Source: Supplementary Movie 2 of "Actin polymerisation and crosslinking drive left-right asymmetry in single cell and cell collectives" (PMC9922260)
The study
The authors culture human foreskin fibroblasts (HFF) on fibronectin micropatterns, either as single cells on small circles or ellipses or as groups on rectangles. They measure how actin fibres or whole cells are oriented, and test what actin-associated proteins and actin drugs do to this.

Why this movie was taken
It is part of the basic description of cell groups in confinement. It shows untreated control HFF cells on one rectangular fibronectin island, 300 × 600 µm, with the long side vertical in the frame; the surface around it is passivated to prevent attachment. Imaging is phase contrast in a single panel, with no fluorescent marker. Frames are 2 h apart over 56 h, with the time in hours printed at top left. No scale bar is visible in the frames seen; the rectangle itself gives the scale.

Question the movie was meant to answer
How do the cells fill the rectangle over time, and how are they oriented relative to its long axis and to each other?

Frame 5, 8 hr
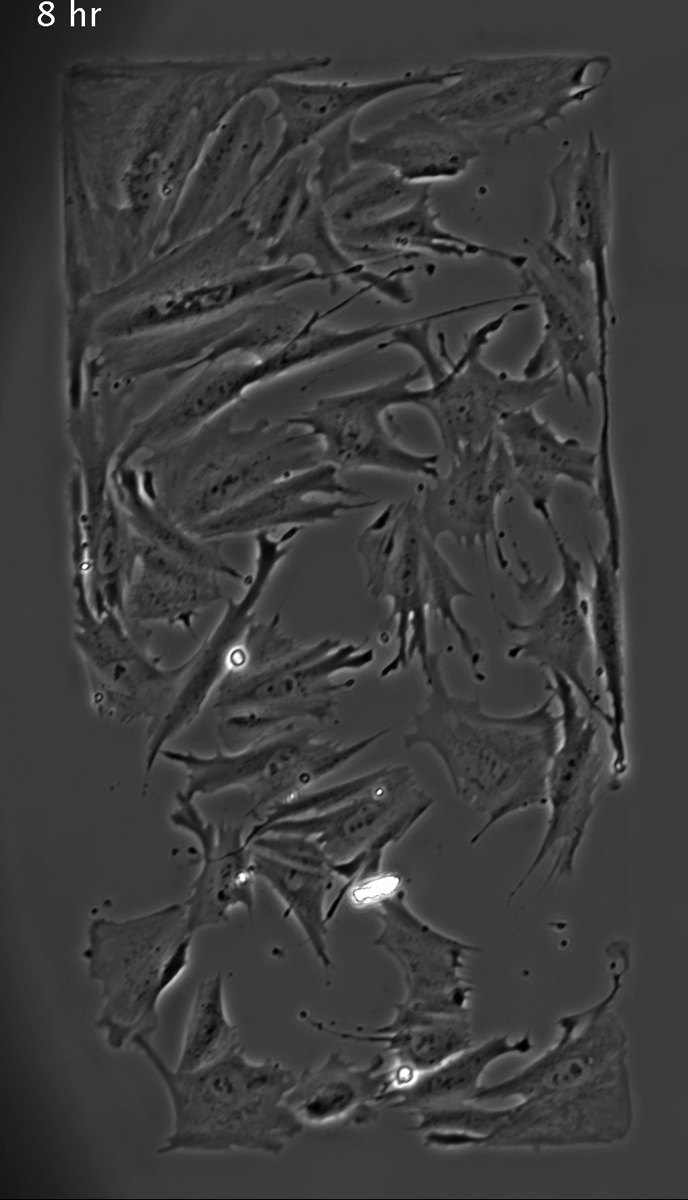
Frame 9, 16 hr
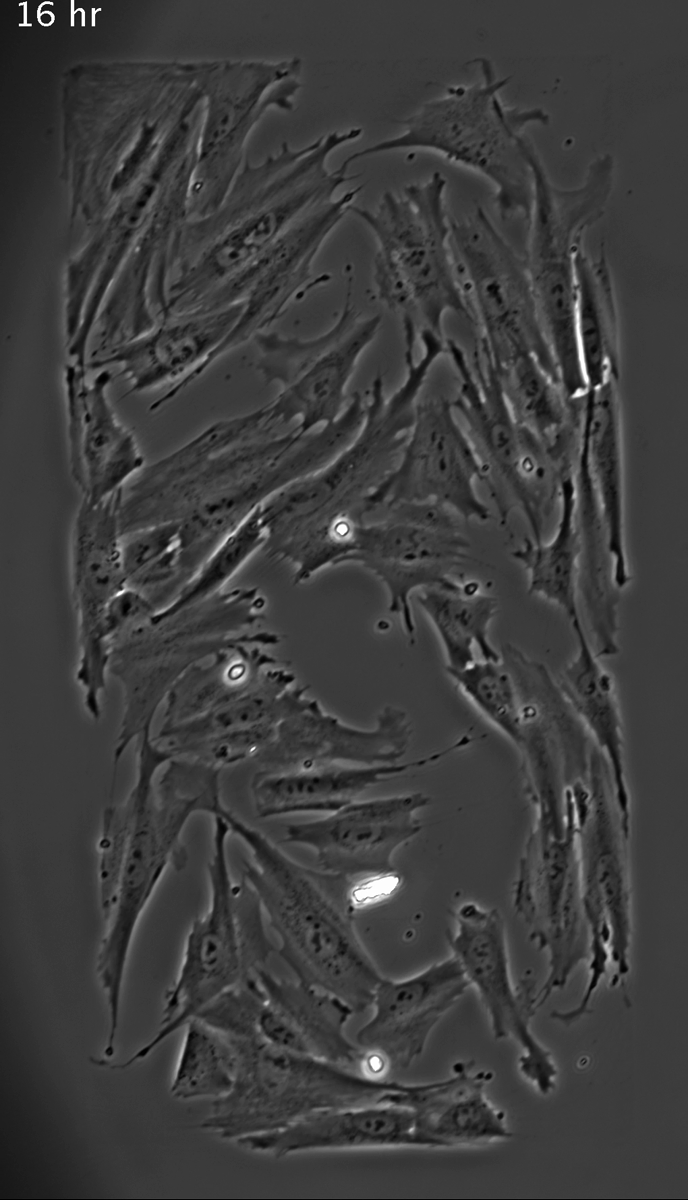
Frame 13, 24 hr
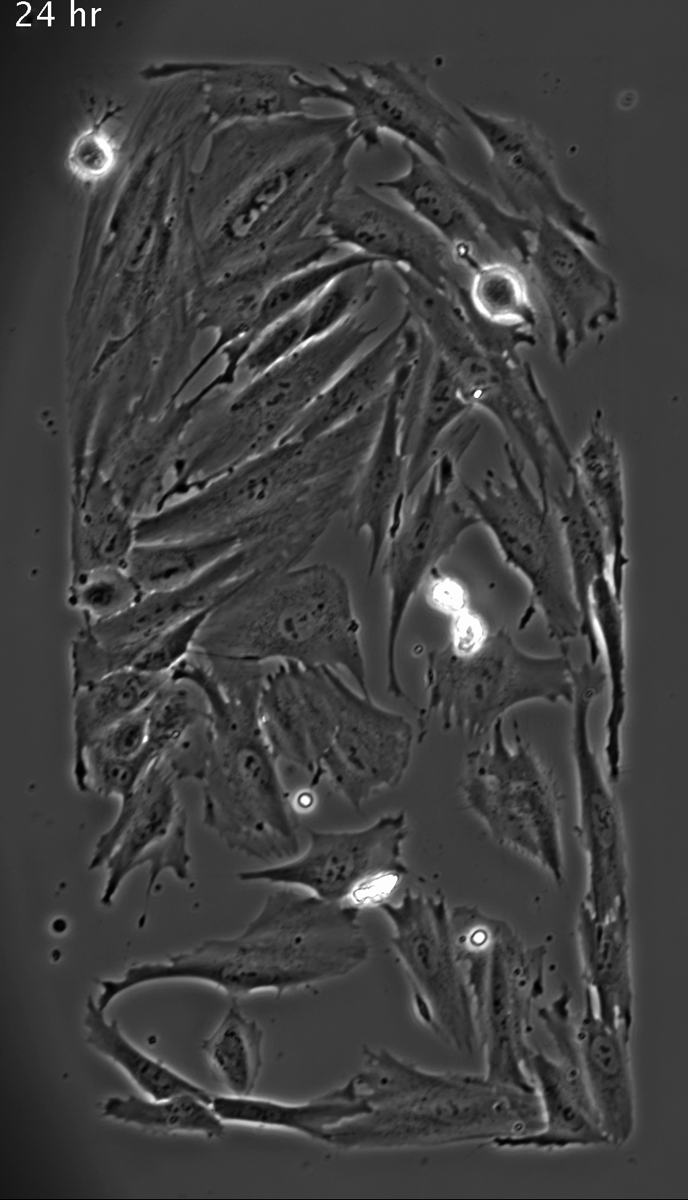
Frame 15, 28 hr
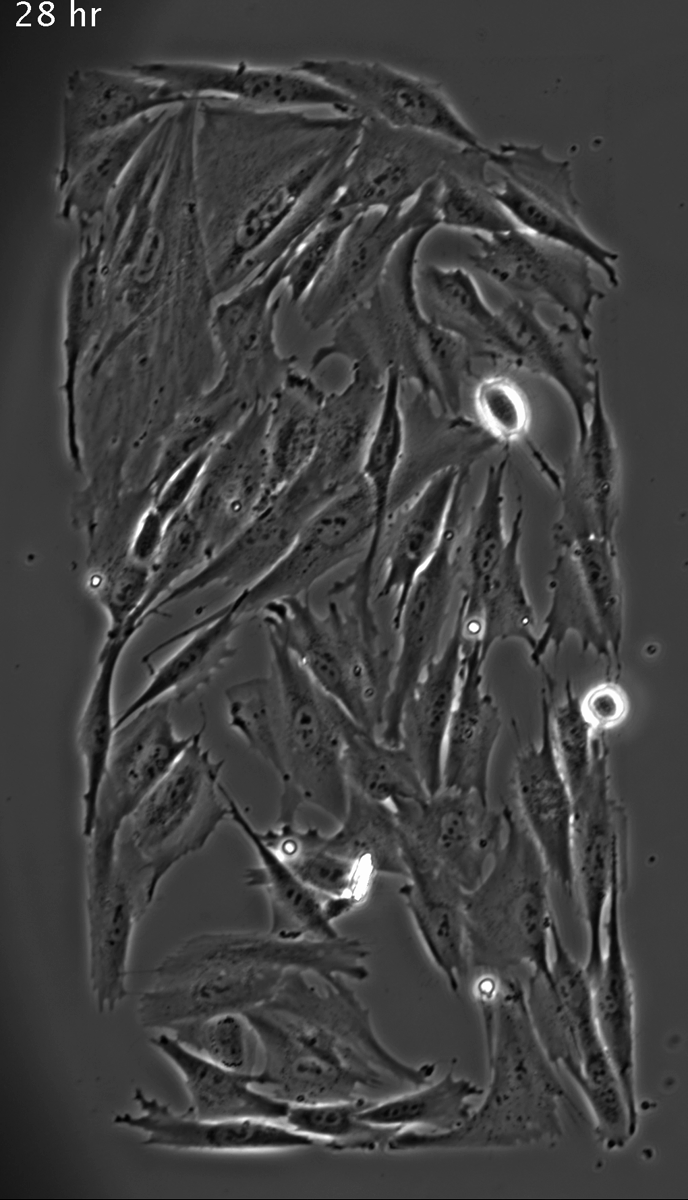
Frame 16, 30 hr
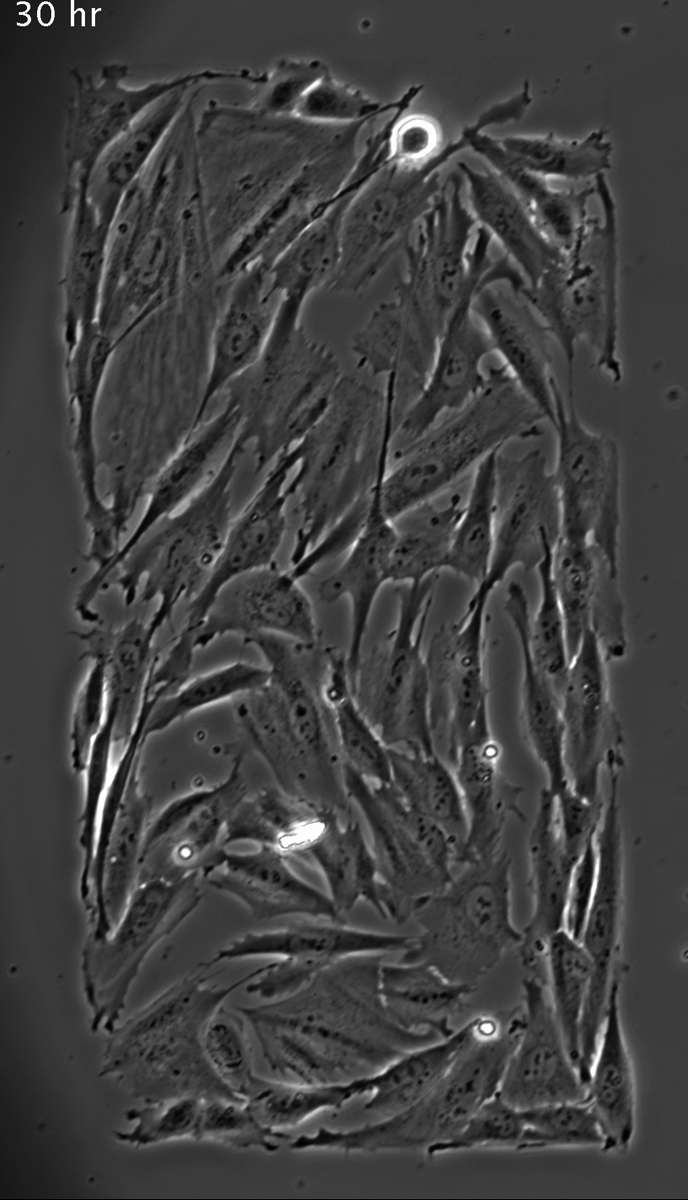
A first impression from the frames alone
The up-right lean moves across the island from left to right, and its starting region later loses it. Seen: at 8-24 h the up-right lean sits mainly in the left half, while the upper right leans the other way. It reaches the upper right by 32-34 h. At 40 h the lean is clearest left of and at the midline, with more upright cells on the right. By 56 h it is strongest in the centre and right, the left border zone is nearly upright, and a small opposite wedge lies left of the midline. Inference: the final state is a gradient of angle across the width, not a uniform tilt. A fixed angle set by each cell would not alone predict this. Border anchoring, migration of tilted cells or a moving orientation defect could all contribute.

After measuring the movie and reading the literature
Wrong-leaning cell patch shrinks away as island fills
On the one cell island filmed, the two halves lean opposite ways at about one day, then the wrong-leaning patch at upper right shrinks toward the right-hand wall and is gone by 34 hours, while the left half only temporarily loses its lean.

What cannot be tested comes first. There is one island, no other movie of a cell group, and 2 h spacing that defeats tracking (27-37% of blocks pass a forward-back check). Cause, handedness and repeatability are therefore open.

Fibroblasts on a rectangle align with neighbours and with walls. I measured local orientation with a method that recovered known angles and was stable to smoothing and clipping. The early opposition is real: at 24 h the left half leans +47 degrees and the right -15 (difference -62, CI -75 to -37); by 34 h both lean up-right, +19 and +23. Before about 20 h the comparison is too noisy, and much of the left is nearly transverse.

"Moves from left to right" is partly right. In the top and middle thirds the right-hand columns gain the up-right lean later, at about 26-42 h; in the bottom third the interior changes together at 32-36 h. One up-left patch at upper right falls from 70 blocks at 24 h to none at 34 h, and its left edge retreats about 57 um while its right edge stays by the wall. I first read this as shrinking in place; the edge measurement corrected that.

The left does not lose its lean for good: it falls to +4 at 44 h and ends at +11, 90% of tilted blocks up-right. At 56 h the right exceeds the left by 8 degrees, in 20 of 24 rows, but in only 13 and 15 of 24 at 48 and 52 h, and most of the size comes from the bottom third. Both walls are upright. A fixed cell tilt plus wall alignment could give such a map, so it does not argue against one. A test for a point-symmetric diagonal texture failed against swap controls.

The likeliest account, inferred, is coarsening of orientation patches as the sheet fills. A directed front and carriage of tilted cells remain possible; one binucleate cell on the left stayed within about 36 um for 40 h, which says nothing about the others.

The paper reports 48 h averages per island, and the rectangle stills I opened show end states only. A reviewer noted two -1/2 defects, and the authors defer reorganisation on rectangles to later work. The nearest opened paper, PMC9585451, already reports that bias varies across a patterned line. What remains new is the timing of one patch loss on one island, of modest interest.

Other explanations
1. Left-to-right front of turning. For: onset order in the top and middle thirds and the retreating patch edge. Against: bottom third interior columns change together (32-36 h); onset is not monotonic in the middle third; 40-56 h gains are small (left +2, CI -1 to 6; right +6, CI 0 to 12). In practice hard to separate from a retreating domain boundary with one island. About 0.2 as a directed process.
2. Transport of tilted cells, including the authors' proposed anticlockwise boundary streaming. Needed test, cell tracking, cannot be run: block matching at 2 h spacing passes forward-back in 27-37% of blocks. Against it, 1 of 1 recognisable binucleate cell stayed within about 65 px (36 um) from 16 to 56 h, local angle 49 to 27 deg, with scatter up to 58 (hand-located); one cell is no test of the rest. About 0.3 as a contributor.
3. A moving orientation defect. A retreating domain edge may involve one; not tracked, untested.
4. Fixed cell-set tilt plus wall alignment. Compatible with upright walls and tilted interior, so non-uniformity alone does not argue against it. Does not explain the early opposed patch.
5. Artefact. Smoothing, clipping and texture checks give no sign of it; early values rest on few large cells and there is more bare area on the right (0.12 against 0.06 at 16 h; 0.08 against 0.04 at 24 h). About 0.05.

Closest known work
Nearest opened: PMC9585451 (passages read; brain endothelial cells on lines). It splits 100 um lines into five regions and reports that bias differs between edges and centre, with cues passing a few cells inward from the boundary. Same: tilt depends on position across the width. Differs: cell type, opposite bias, region analysis of stained images; no loss of an opposed domain over time in the passages read.
PMC9922260 (opened; source): same cells and island, same final tilt, no time course or width profile found.
PMC6190404 (passages; C2C12 on stripes): tilted alignment at 12 h; speculates that alignment spreads through cell contacts.
PMC12677580 (passages; rectangles): alignment becomes evident on confluency; analyses a central crop.
PMC8767198 (abstract only): calculated alignment and defects in non-circular shapes.
Duclos 2018 and Chen 2012 are cited by the authors, not found in the open search, not read.
Left as new: only the timing of one patch loss (24-34 h) on one control island.

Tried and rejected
Point-symmetric (И) final texture: overlap no better than swap controls and no sin2theta correlation; dropped. 'Shrinks in place': rejected, the left edge retreats rightward. 'Late gradient is only the lower-right corner': narrowed, since 20 of 24 rows agree in sign at 56 h, though 13 and 15 of 24 at 48 and 52 h. Block-matching flow: 27-37% forward-back agreement, unusable. Dip and regrowth of whole-island tilt (9 deg at 44 h to 15-17; +6, CI 2 to 11): small, not claimed separately. Halves comparison at 0-18 h: CIs too wide.

